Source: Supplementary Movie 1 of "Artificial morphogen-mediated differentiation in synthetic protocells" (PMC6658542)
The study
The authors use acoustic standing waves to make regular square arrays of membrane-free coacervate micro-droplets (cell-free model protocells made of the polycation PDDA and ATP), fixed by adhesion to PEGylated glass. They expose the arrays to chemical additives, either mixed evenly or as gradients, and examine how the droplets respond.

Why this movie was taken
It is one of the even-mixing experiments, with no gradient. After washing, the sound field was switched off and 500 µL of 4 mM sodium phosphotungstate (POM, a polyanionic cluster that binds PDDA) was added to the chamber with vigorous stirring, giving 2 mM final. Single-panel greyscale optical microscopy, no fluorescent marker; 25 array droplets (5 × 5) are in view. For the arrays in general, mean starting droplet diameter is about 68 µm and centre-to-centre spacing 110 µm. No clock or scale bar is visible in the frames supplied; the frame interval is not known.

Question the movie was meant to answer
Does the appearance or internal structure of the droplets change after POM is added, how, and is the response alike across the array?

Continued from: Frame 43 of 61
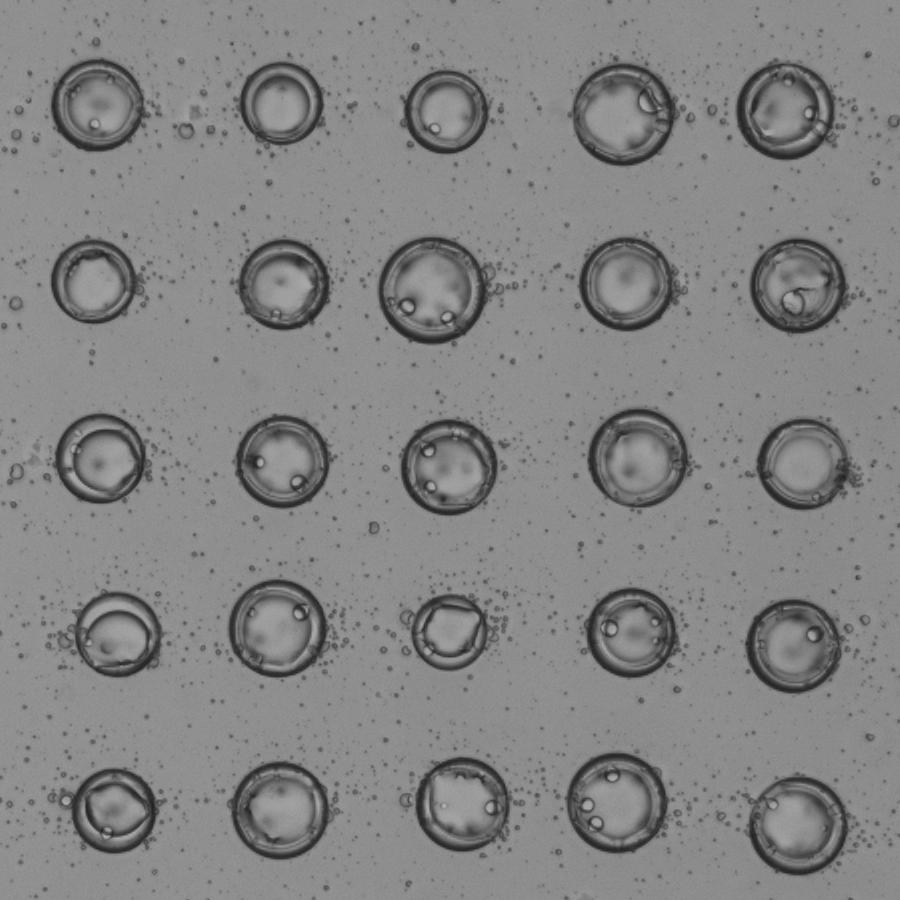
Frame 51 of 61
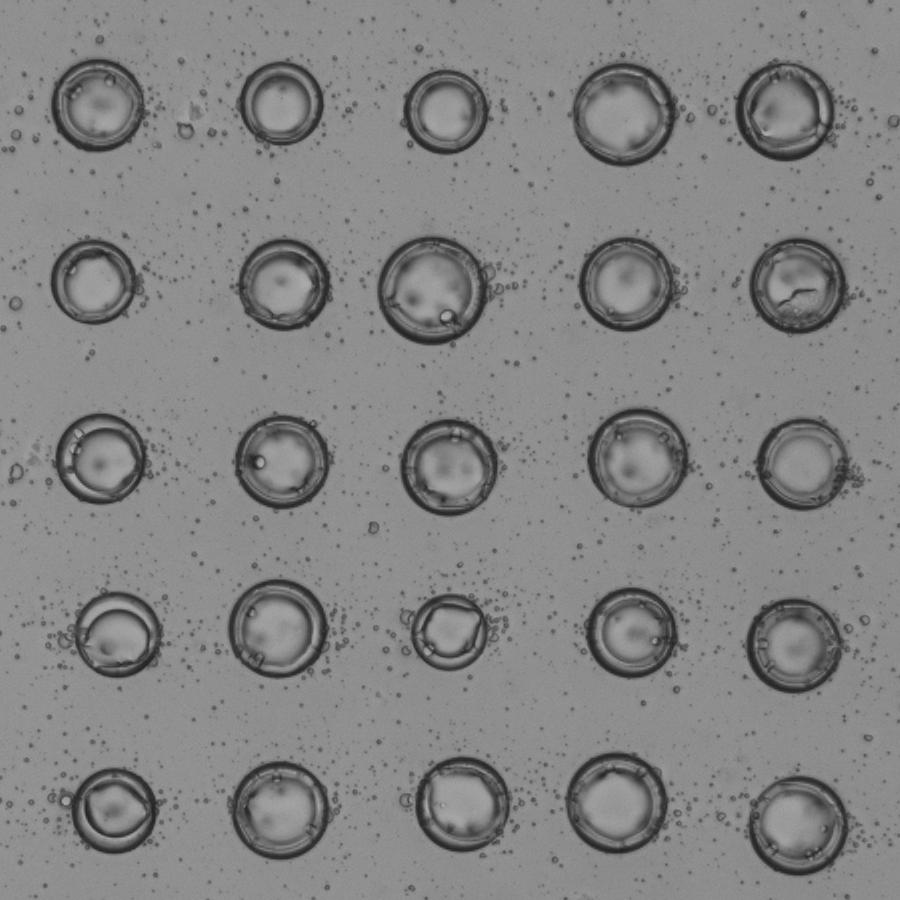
The protocells are now finishing the clearance of their second-generation pockets, leaving most with one broad inner compartment inside a continuous surrounding layer. Pockets still break singly: the fourth droplet of the fifth row loses two of its three before the last goes, and the central droplet loses its pair a few frames apart. In the second droplet of the fourth row, a pocket briefly becomes a dark remnant before vanishing. Such staggered losses point to chance thinning and rupture of each coacervate film, not a shared trigger. Outer diameters still creep up by only about 1% and do not fall when pockets go, so contents probably empty into the inner compartment, strengthening the watery-lumen reading.

Few large pockets replace those lost, although small ones persist or grow at some rims, so POM–ATP exchange is probably slowing. In the last droplet of the second row, merging leaves a jagged line that persists for several frames beside a grainy patch. This is probably a stiffened POM–PDDA film or one pinned on grainy material, since a free liquid film should retract. The oldest angular outlines also persist.

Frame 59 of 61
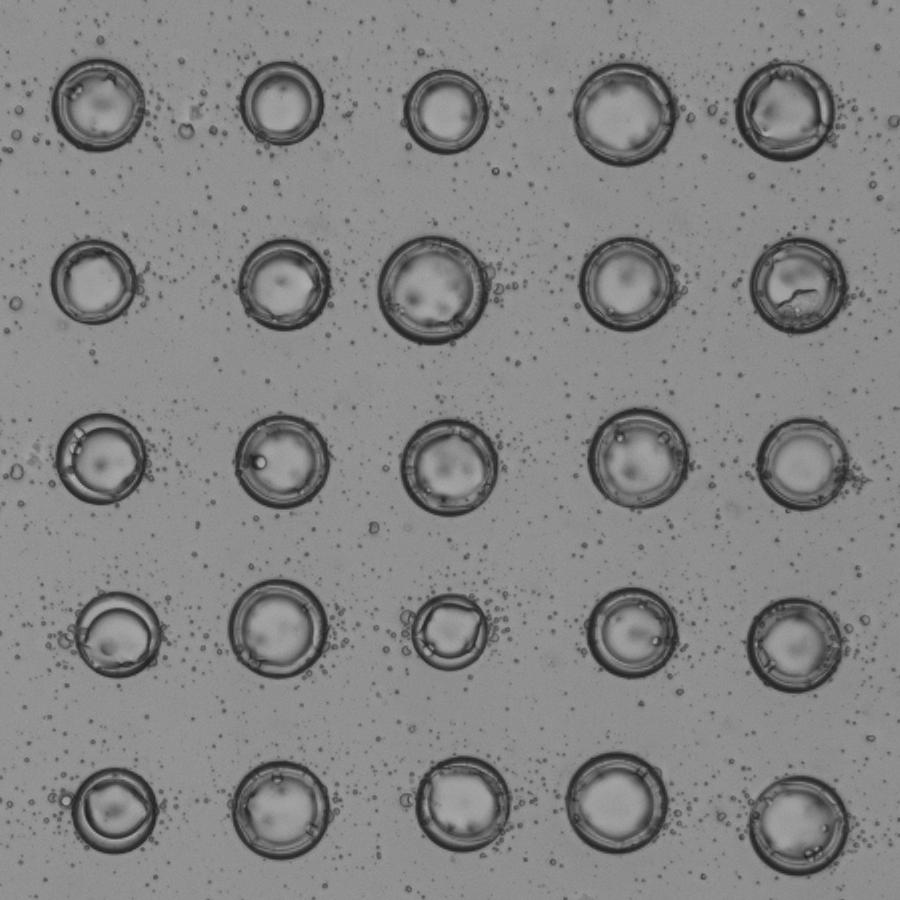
The protocells have settled into a near-steady architecture, a continuous outer layer around one broad inner compartment, with only isolated ruptures still refining it. In the third droplet of the second row, a bright pocket sits unchanged for several frames, then vanishes within two frame intervals. It leaves a dark remnant on the inner boundary, probably the collapsed film, and the body does not shrink, so the contents most likely drained into the lumen. The first droplet of the top row also loses a pocket.

Outer diameters change by 1% or less, suggesting that osmotic water entry has nearly balanced or that a stiffened POM–PDDA surface now resists it. Exchange has not wholly stopped: small pockets sharpen or grow in the fourth droplet of the third row and at the rim of the last droplet of the fifth.

The jagged line and angular outlines persist, favouring locally stiffened or pinned material. The layout resembles the POM-made vesicles of earlier work, but without a label neither a membrane nor a watery lumen is proven.

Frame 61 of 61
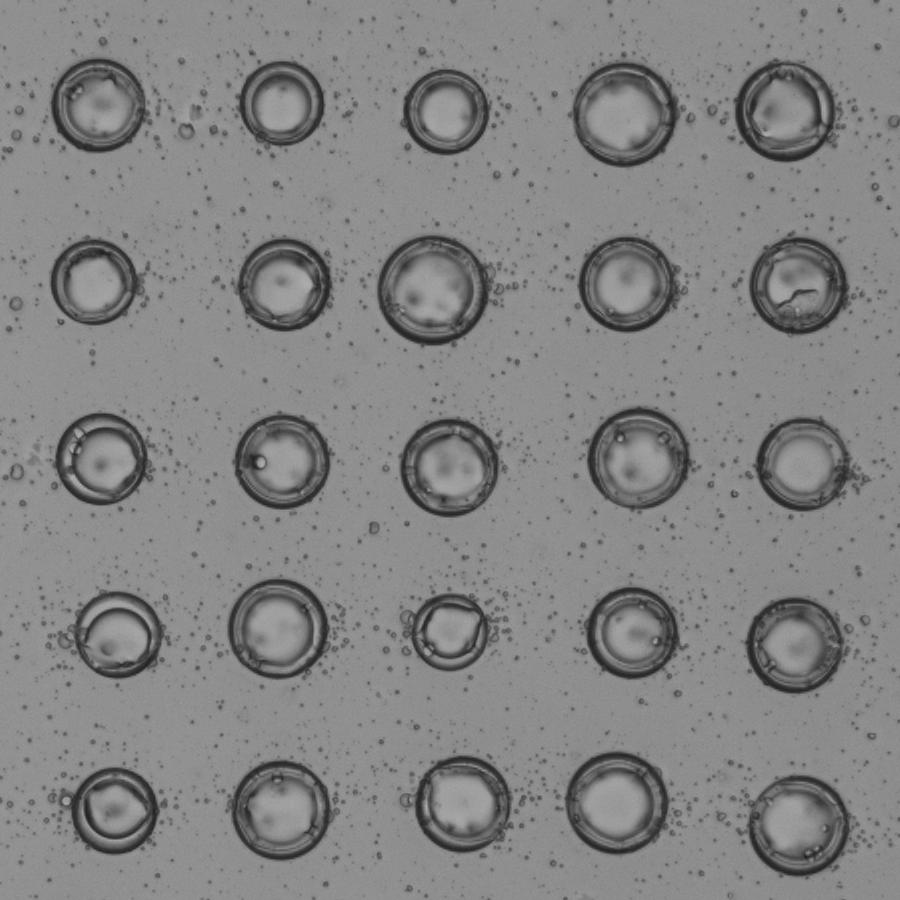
The protocells hold their new architecture almost unchanged over these last frames. All 25 keep their diameter, their place and a broad inner compartment within a continuous outer layer. In the third droplet of the second row, the dark remnant of the recently ruptured pocket has largely smoothed into the inner boundary, so at least some of that material can still relax. The jagged line in the last droplet of that row and the angular outlines stay fixed, as expected if stiffened POM–PDDA or pinning holds them. Paired pockets in the fourth droplet of the third row also persist, so this is probably a slowly evolving, arrested state and not full equilibrium.

Across the movie, the array responded alike in onset and sequence: contraction, vacuolation, swelling and coalescence. It differed in rupture timing and final detail, as expected when POM is evenly mixed but film rupture is random. POM-driven vesicle formation fits best, though neither membrane nor watery lumen is directly shown.

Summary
PDDA and ATP form a liquid held together by exchanging charge pairs. POM, a stronger partner for PDDA, probably displaces ATP and reorganises that liquid. Frame numbers serve as times because the interval is unknown. The protocells began clear and single-phase (frame 1). At frame 5 all 25 narrowed abruptly, by about 9%, probably as POM cross-linked PDDA and expelled water; pulling in from the glass could contribute, since earlier PDDA/ATP array droplets sat on it as hemispheres (PMC5059748). By frame 8 every droplet held many small vacuoles, mostly near the rim. From frames 11 to 27 these fused while the bodies widened, regaining their starting width near frame 16. Osmotic water entry driven by ATP is the accepted cause in related vesicles (PMC6941959). A second generation of pockets grew along the inner boundary around frame 35 and largely ruptured by frames 43–59. By frame 61 each body had a continuous outer layer around one broad inner compartment. Bodies were then 11–20% wider than at the start (median about 15%) and about 27% wider than at their narrowest in frame 6. Growth had almost stopped, probably because osmotic drive had faded or the POM–PDDA surface resisted it.

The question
Yes, both appearance and internal structure change. Homogeneous droplets contract (frame 5), fill with vacuoles (frames 7–8), swell and coarsen (frames 11–27), and settle as one broad compartment inside an outer layer (frames 59–61). All 25 share the onset, order and final layout, as expected for evenly mixed POM. They differ in rupture timing (frames 21 and 35), leftover pockets and the shape of the inner boundary. What forms is best read as a vesicle with a watery lumen: the broad compartment grows from vacuoles, and later pockets empty without the body shrinking. Composition is unlabelled, and a membrane of 0.5–0.8 µm, as in related vesicles (PMC6941959), would be too thin to resolve here. Stirring or dilution alone is unlikely, because companion movies with the same added volume and stirring end differently with POM dose. At 0.5 mM the droplets narrow only about 2%, form pockets later and stay multi-compartment; at 1 mM they narrow about 10%, vacuolate and become balloon-like; at 20 mM they buckle at once. None of these omits POM altogether.

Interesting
1. Angular inner outlines persist in the third droplet of the fourth row (from frame 20) and the first of the fifth, and a jagged line stays in the last of the second, while other ruptured films smooth out. Local POM–PDDA gelation or pinning could explain this; the long-lasting buckles at 20 mM show that POM can stiffen these bodies. Moderately sure. Test with FRAP of labelled PDDA and microrheology.

2. Small droplets beside the array barely swell, and several become notched or C-shaped (from frame 8), with few resolvable vacuoles. With more surface per volume, they may form a stiff POM–PDDA skin throughout before a core can separate, so vesicle formation may need a minimum size. Low to moderate confidence, since optical resolution limits this. Test with size-graded droplets and confocal imaging.

3. Small particles between the protocells increase steadily, by a little over half between frames 9 and 61, and a clump gathers on the flank of the last droplet of the third row by frame 27. Many of the larger ones appear at full size and then stay, so they probably settle from above: stirred coacervate, or PDDA condensed by POM in solution. Moderately sure of the increase, low confidence in its source. Test with labelled PDDA, washing before POM, and a stirred control without POM.

